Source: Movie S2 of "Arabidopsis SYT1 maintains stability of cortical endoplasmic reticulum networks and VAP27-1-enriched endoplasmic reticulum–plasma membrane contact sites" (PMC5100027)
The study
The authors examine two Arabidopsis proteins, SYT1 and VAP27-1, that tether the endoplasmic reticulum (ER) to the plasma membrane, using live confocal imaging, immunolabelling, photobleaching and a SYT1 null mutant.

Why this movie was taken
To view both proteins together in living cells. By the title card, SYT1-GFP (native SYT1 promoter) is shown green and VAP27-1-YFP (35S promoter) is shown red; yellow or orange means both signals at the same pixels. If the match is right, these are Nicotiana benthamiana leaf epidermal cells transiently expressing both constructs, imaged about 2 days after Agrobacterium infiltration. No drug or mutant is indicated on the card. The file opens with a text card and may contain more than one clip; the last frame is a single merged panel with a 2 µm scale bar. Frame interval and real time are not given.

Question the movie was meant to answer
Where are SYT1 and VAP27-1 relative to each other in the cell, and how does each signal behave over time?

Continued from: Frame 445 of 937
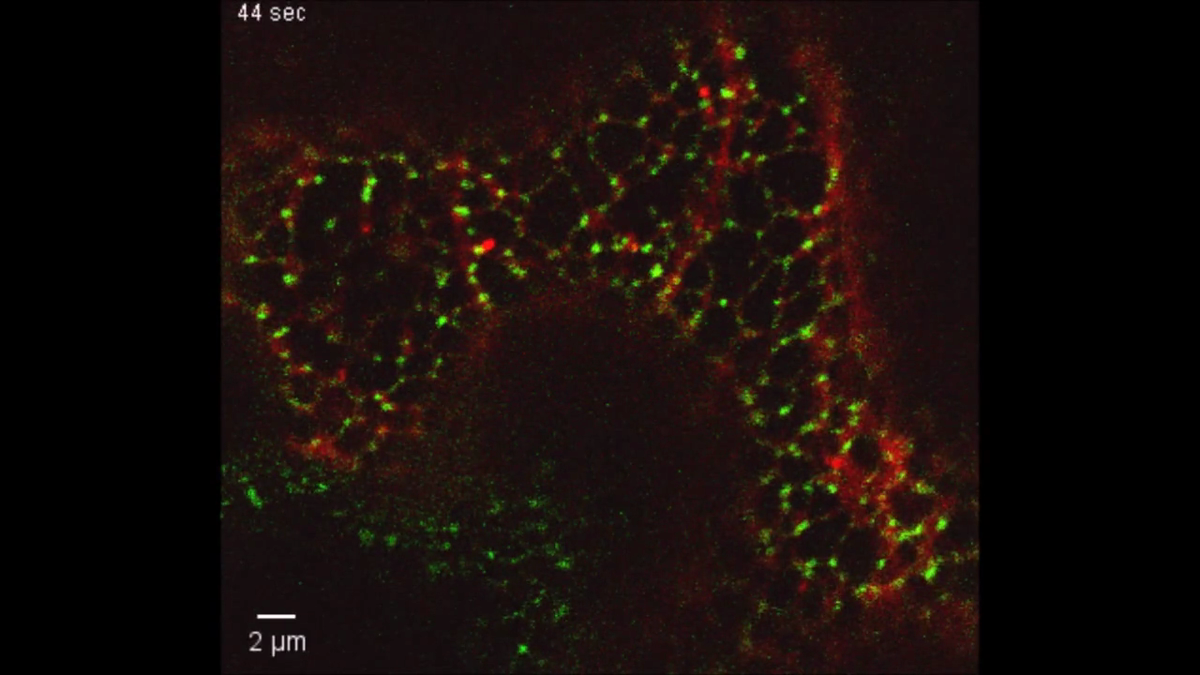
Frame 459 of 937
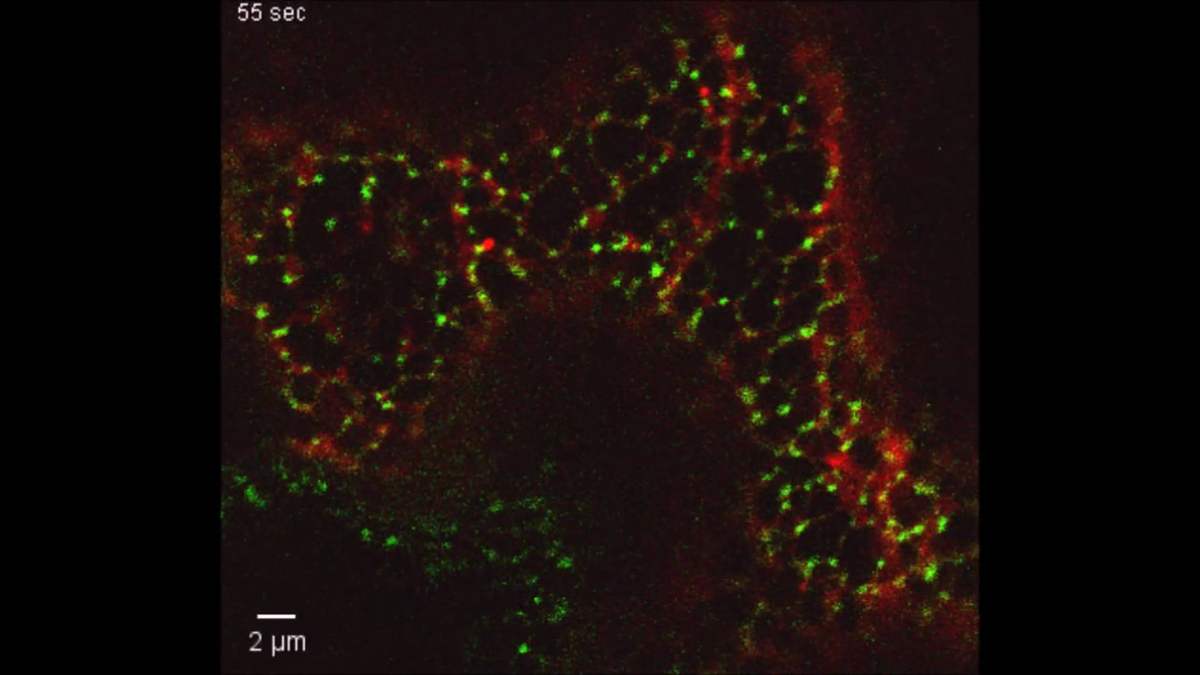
The SYT1 sites go on acting as fixed points while the ER between them looks different, most clearly in the VAP27-1-rich, partly sheet-like region at the lower end of the thick strand. Between the 44 and 55 s scans, a curved strand along its outer edge is lost or displaced, and one mesh opens into a clearer ring, yet the bright SYT1 spots around it stay within 0.3 µm. Membrane may slide and redistribute between sheet and tubules while these sites stay attached to the plasma membrane. The slow focus drift goes on, however, and this side of the cell is the one getting sharper.

VAP27-1 again behaves as more than one pool. Its compact clusters, including the one touching SYT1, hold still, whereas the patch in this region sharpens and changes outline, and diffuse signal strengthens along the inner side of the thick strand. The sharpening and strengthening fit the drift; the change of outline may be bulk ER. So SYT1 spots keep their places whether the local ER is reshaped or only refocused, and VAP27-1's compact clusters are equally steady.

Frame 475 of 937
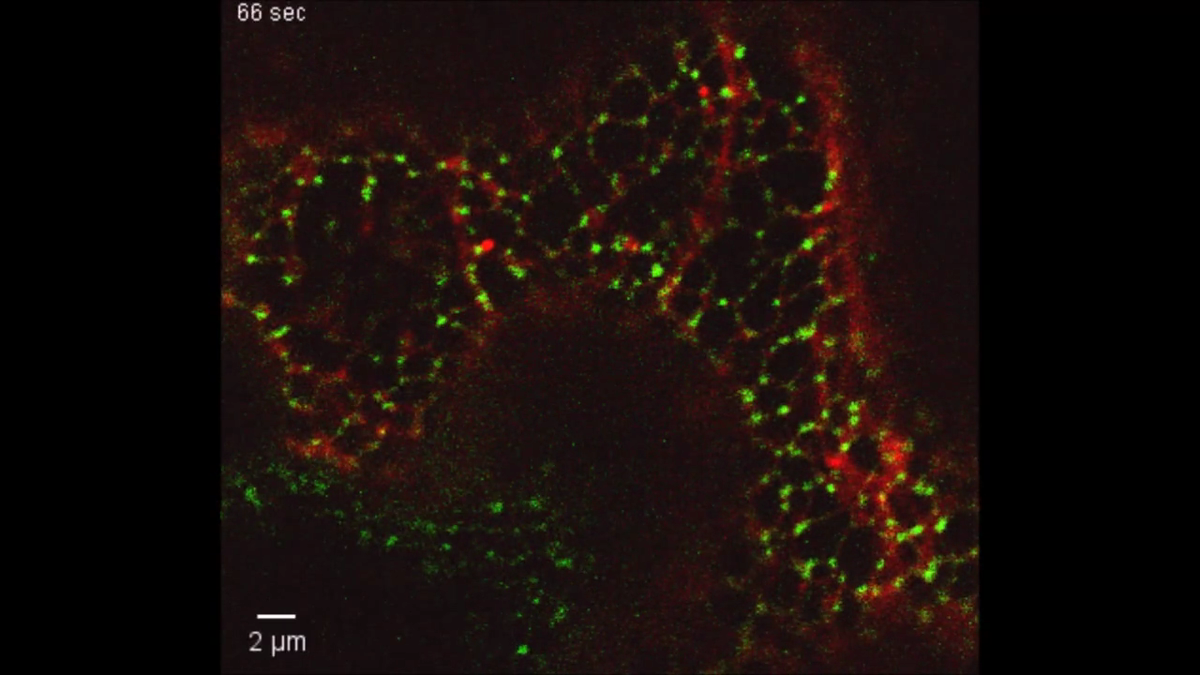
Most SYT1 sites keep anchoring the cortical ER over this 11 s step, and little of the membrane between them is clearly reshaped. The curved tubule closing a rounded mesh beside the lower end of the central VAP27-1-rich strand shows well again. It was visible from the first scan and had only dimmed at 55 s, so it is a lasting part of the network whose brightness varies, and the bright SYT1 spots around it hold position.

Weak spots are harder to judge. A dim SYT1 spot just beyond that mesh disappears while its neighbour about 1.5 µm away stays, and another brightens on a nearby tubule. At the lower edge of the large mesh by the right-hand strand, SYT1 signal weakens as VAP27-1 strengthens at nearly the same place. Single-scan changes of this size occur in thin tubules with slight focus change or signal fluctuation, so they show neither loss of a site nor displacement of one protein by the other.

The compact VAP27-1 clusters remain still, including the one touching SYT1, so this clip still does not rank SYT1 sites as the steadier of the two.

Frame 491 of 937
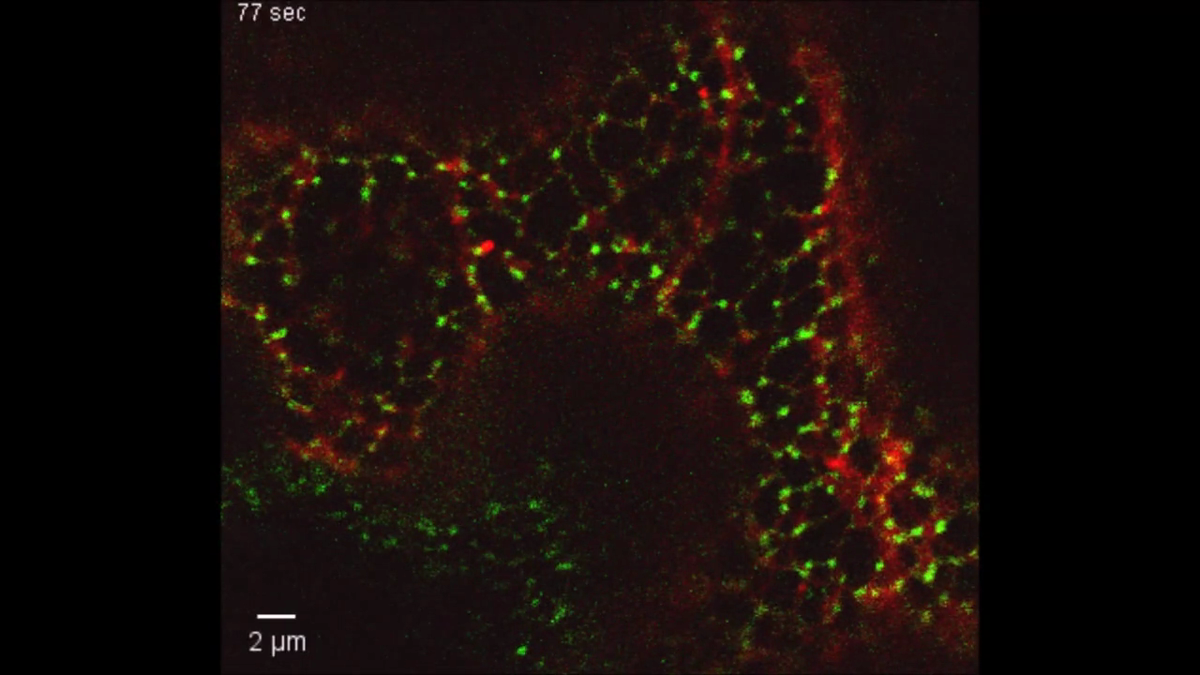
SYT1 sites go on holding the cortical ER in place over this 11 s step. Nearly all the bright spots along the right-hand mesh and around the left-hand ring stay put, while the VAP27-1-rich membrane among them changes slightly. At the lower end of the thick strand, the rim of one mesh loses much of its VAP27-1 and the strand beside it becomes more distinct, yet neighbouring SYT1 spots barely shift. Lipid-bound sites with membrane flowing between them would behave this way, though focus is still drifting.

That drift now matters on the left. The interior of the ring has nearly emptied of SYT1 and VAP27-1 since the start, including its compact VAP27-1 cluster, while the right-hand side has become sharpest. Both proteins go together, so this is probably a curved cortex cut progressively deeper, leaving its rim, and not disassembly of the sites inside it.

At the lower edge of the large mesh by the right-hand strand, SYT1 is clear again with VAP27-1 still beside it, so VAP27-1 has not replaced it.

The three brightest compact VAP27-1 clusters still in focus stay put, so both proteins have stationary sites here. The dim SYT1 spots in the probable neighbouring cell are too weak to track reliably.

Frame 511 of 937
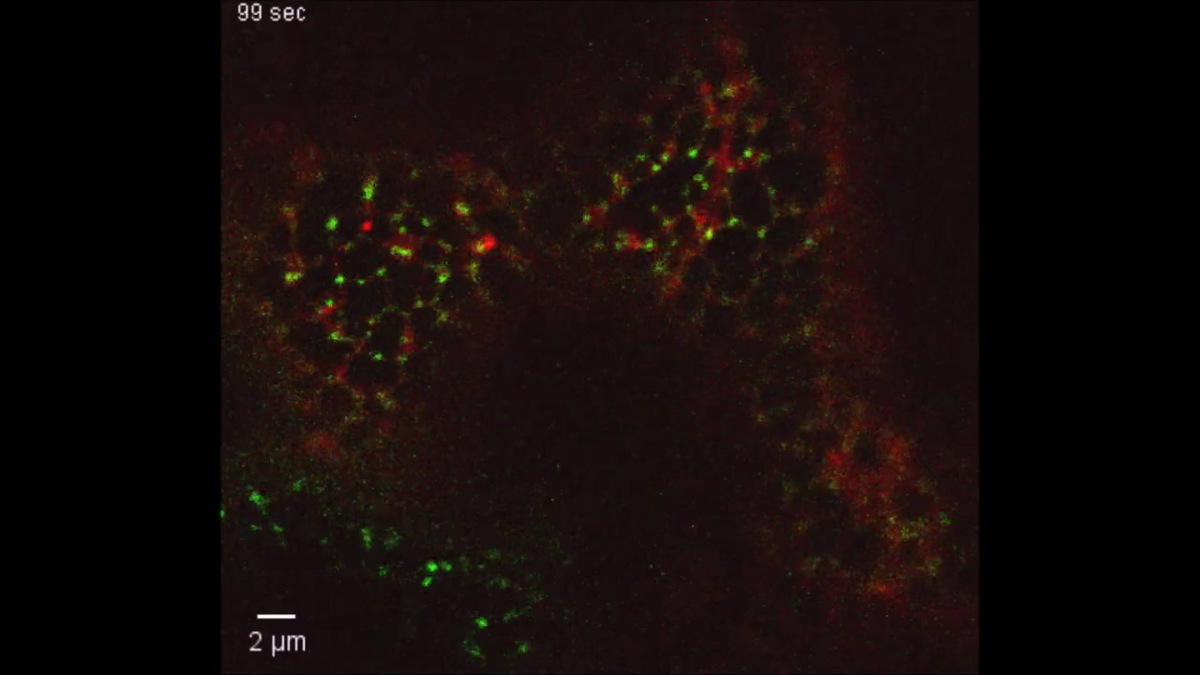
The cortical ER has not dismantled its tethers here: the optical plane jumps between 77 and 88 s, probably outward, so SYT1's sharp loss along the right-hand strand cannot be read as site disassembly. Both proteins blur there together, while the SYT1-dotted mesh inside the left-hand ring returns. The ring was therefore the edge of a section through domed cortex, not one big ER mesh.

The returning sites are the old ones. Most SYT1 spots seen inside the ring at 0 s, about nine in ten, are found again within 0.3 µm at 99 s, among them the elongated spot near the dome's upper rim. The compact VAP27-1 cluster beside them, 1-2 µm from the nearest bright SYT1 spots, also reappears in its old place at full brightness. So both proteins kept their positions through more than a minute of gradual fading, which supports lasting attachment of both kinds of site.

The bright VAP27-1 cluster touching SYT1 spans the focus shift in place with mixed signal at its edge. Separate and adjoining sites thus recur, but SYT1 is not shown to be steadier.

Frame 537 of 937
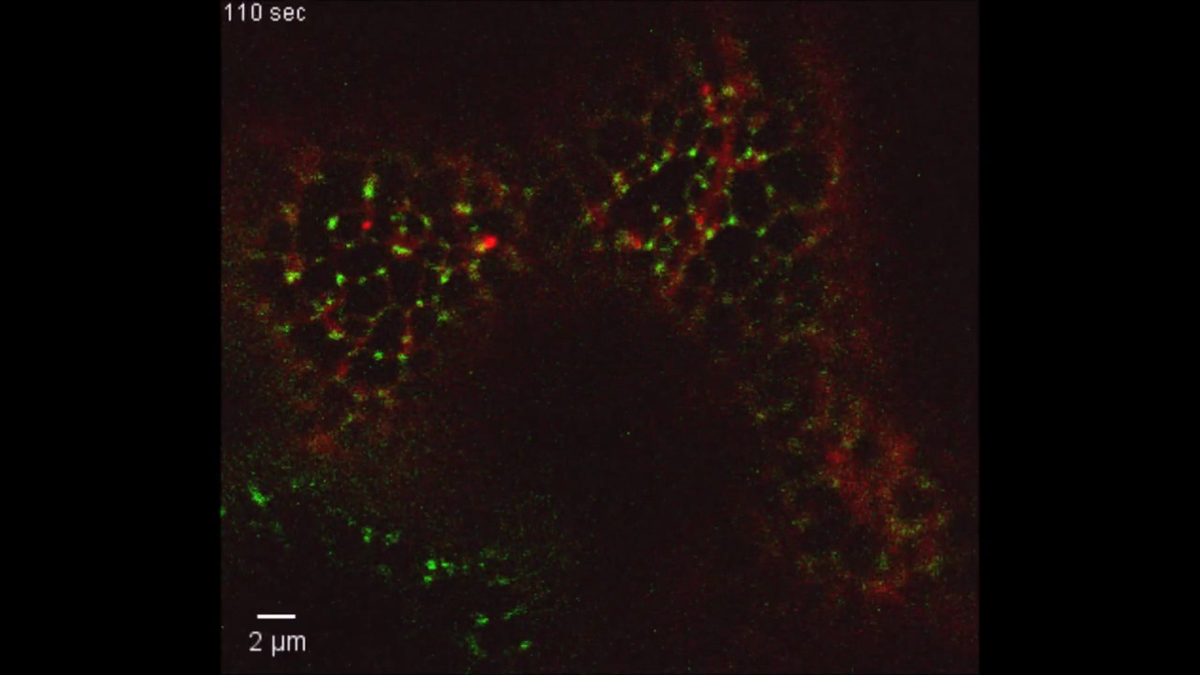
SYT1 sites on the domed cortex keep their places as the ER around them is reshaped, and with focus nearly matched between 99 and 110 s, these changes are more likely real remodelling than those during the earlier focus shift. A small VAP27-1 patch in the left-hand mesh gives way to a curved strand about 1 µm long that ends at a SYT1 spot, while a short SYT1-bearing tubule beside that spot is no longer visible. Nearby, another VAP27-1 patch thins into a straighter tubule and a diagonal tubule becomes more continuous toward a brighter SYT1 spot. Membrane sliding or tension between attached sites would probably do this.

VAP27-1 therefore shows a contrast within one patch of cortex: its weaker, elongated patches change shape with the tubules, whereas its two brightest compact clusters stay still, one beside SYT1 and one apart from it. This gives modest support to "more stationary" SYT1 sites when compared with the reshaping VAP27-1 pool, but not with its compact clusters.

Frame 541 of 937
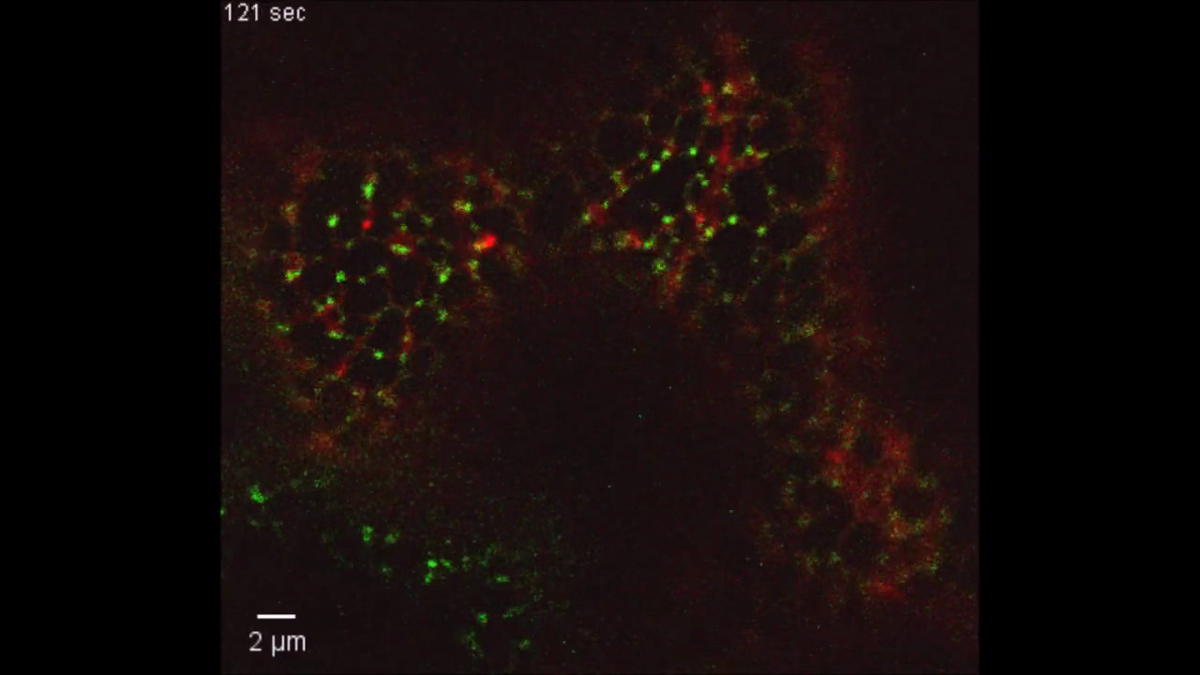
SYT1 sites again hold the cortical ER at fixed points while thin tubules are redrawn between them, now also around the central VAP27-1-rich strand. On the strand's right, the tubule that ran sideways from a SYT1 pair becomes shorter or fainter, and a branch below a second, unmoved SYT1 spot becomes clearer, giving a more open, rounded mesh. A tubule sliding or retracting between attached sites would do this, but outlines sharpen in this area, so a slight focus change could account for part of it.

In the left-hand dome the curved VAP27-1 strand breaks up again: a patch lies near its old place beside one SYT1 spot, with a gap before the SYT1 spot where the strand had ended. That reshaping was therefore reversible within about 20 s, and both SYT1 spots stayed put through it.

Site position is steadier than site brightness. A weak SYT1 spot just inside the large mesh left of the strand nearly fades, while one about 1 µm away brightens in place. Protein turnover or focus is as likely as transfer.

The compact VAP27-1 clusters, beside or apart from SYT1, stay equally still, so SYT1 remains steadier only than the reshaping VAP27-1 membrane.

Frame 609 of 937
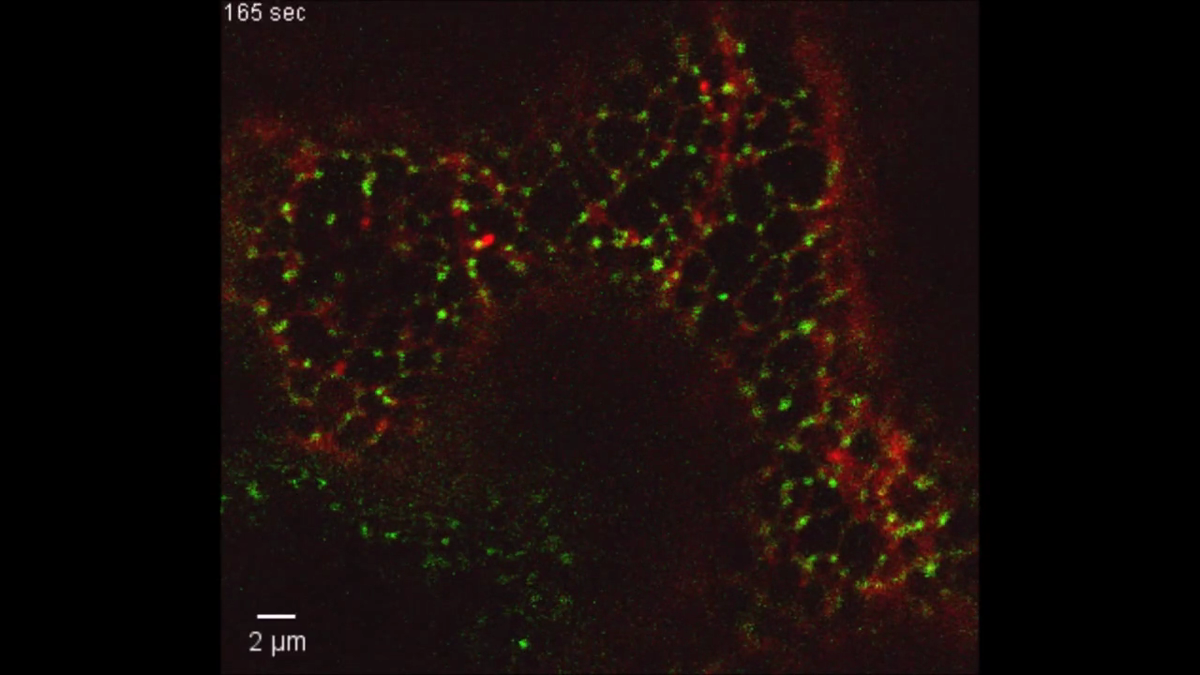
SYT1 sites reappear together along the right-hand cortex as focus moves back, probably inward. Between 132 and 154 s their spots and connecting tubules sharpen from haze, while those inside the left-hand dome fade until mainly its rim remains by 165 s. This opposite change on two parts of curved cortex supports the reading that SYT1's earlier loss was optical, not tether disassembly and reassembly.

Once the right-hand mesh is sharp, SYT1 again shows fixed sites on changing ER. From 154 to 165 s, diagonal tubules beside the strand give way to a rounder mesh, while a bright SYT1 spot at its edge and another farther down stay put. Tubule sliding or relaxing tension could reshape it, though residual focus drift may contribute.

VAP27-1's compact cluster in the lower right also keeps its place from 121 to 165 s, as does the bright one touching SYT1. The cluster inside the left-hand dome dims with SYT1 around it, so its fading probably reflects focus. Both proteins still have stationary sites.

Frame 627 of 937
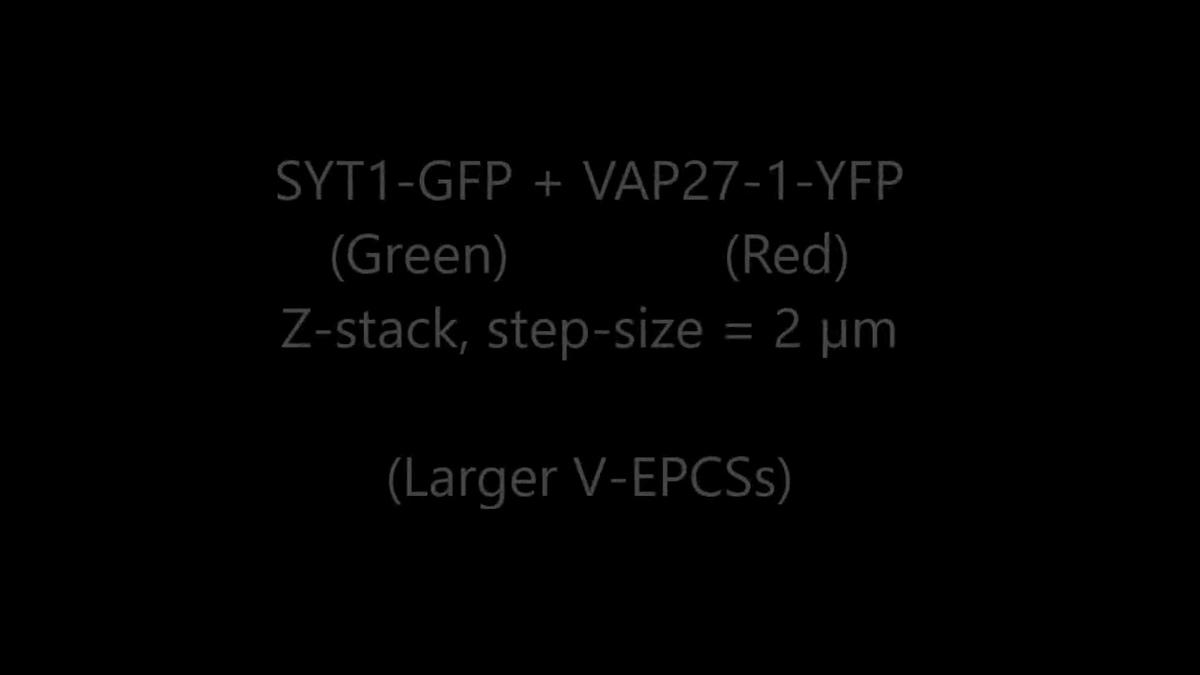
The second recording ends at 165 s with no further change in SYT1, VAP27-1 or the cortical ER, so the loss of signal says nothing about the tethers. Over that clip both proteins had stationary sites, and SYT1 was clearly steadier only than the elongated, reshaping VAP27-1 patches.

The new card announces a Z-stack in 2 µm steps with "Larger V-EPCSs", where V presumably means VAP27-1, which strengthens the reading of S as SYT1. Differences between the coming images should therefore be read mainly as depth, not as ER movement or site turnover. A true contact site should lie at the cell surface, whereas free VAP27-1 should continue into deeper ER strands. Because the cell surface is curved and the steps are coarse, sites may appear at different levels and small ones could be missed between planes. Large VAP27-1 sites could partly reflect 35S-driven excess, so their size need not be the native one.

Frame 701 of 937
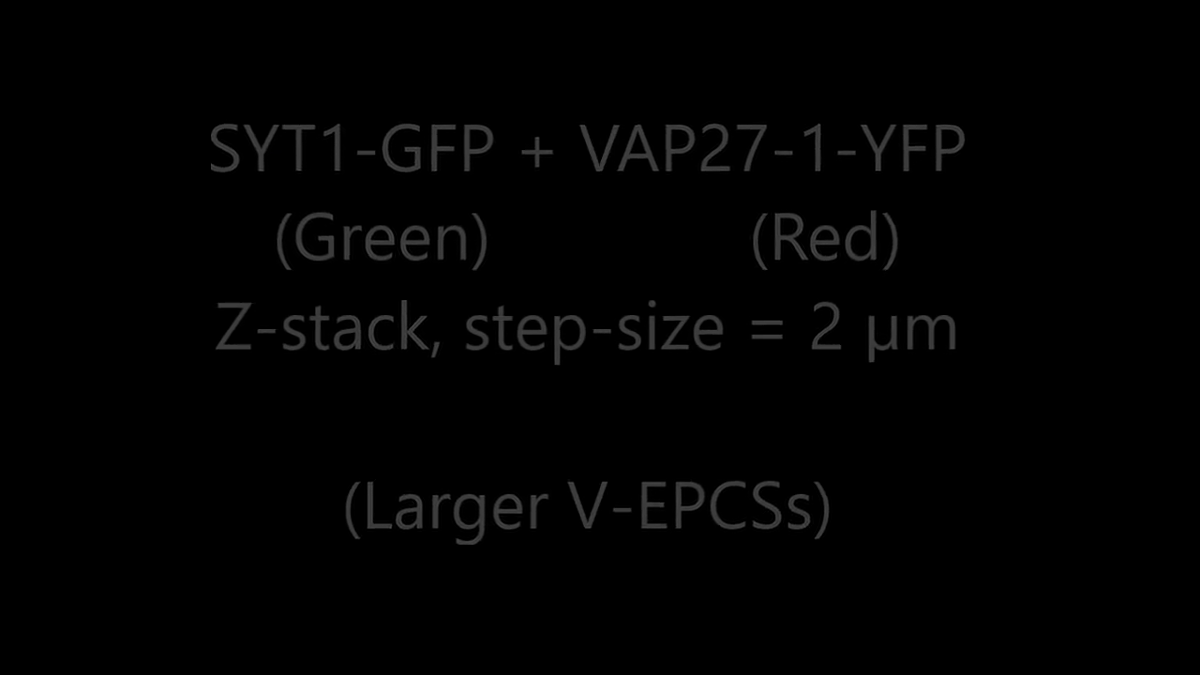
No part of the cell came into view over this interval: the Z-stack card only brightened and faded, so SYT1, VAP27-1 and the cortical ER have shown nothing new, and "Larger V-EPCSs" is still only the authors' label.

One further point will matter when the planes appear. A larger VAP27-1 site could be a wide area of ER pressed against the plasma membrane, or a stack of ER membranes held together by excess VAP27-1. In other work, overexpressed ER membrane proteins, especially with fluorescent tags that weakly dimerise, can zipper ER sheets together. A flat contact site should dominate one plane at the cell surface, whereas a thick stack could persist into the next plane 2 µm deeper, although confocal blur in depth would also carry very bright patches across. SYT1 lying around a large VAP27-1 patch in the same surface plane would extend the neighbouring-domain pattern to bigger sites.

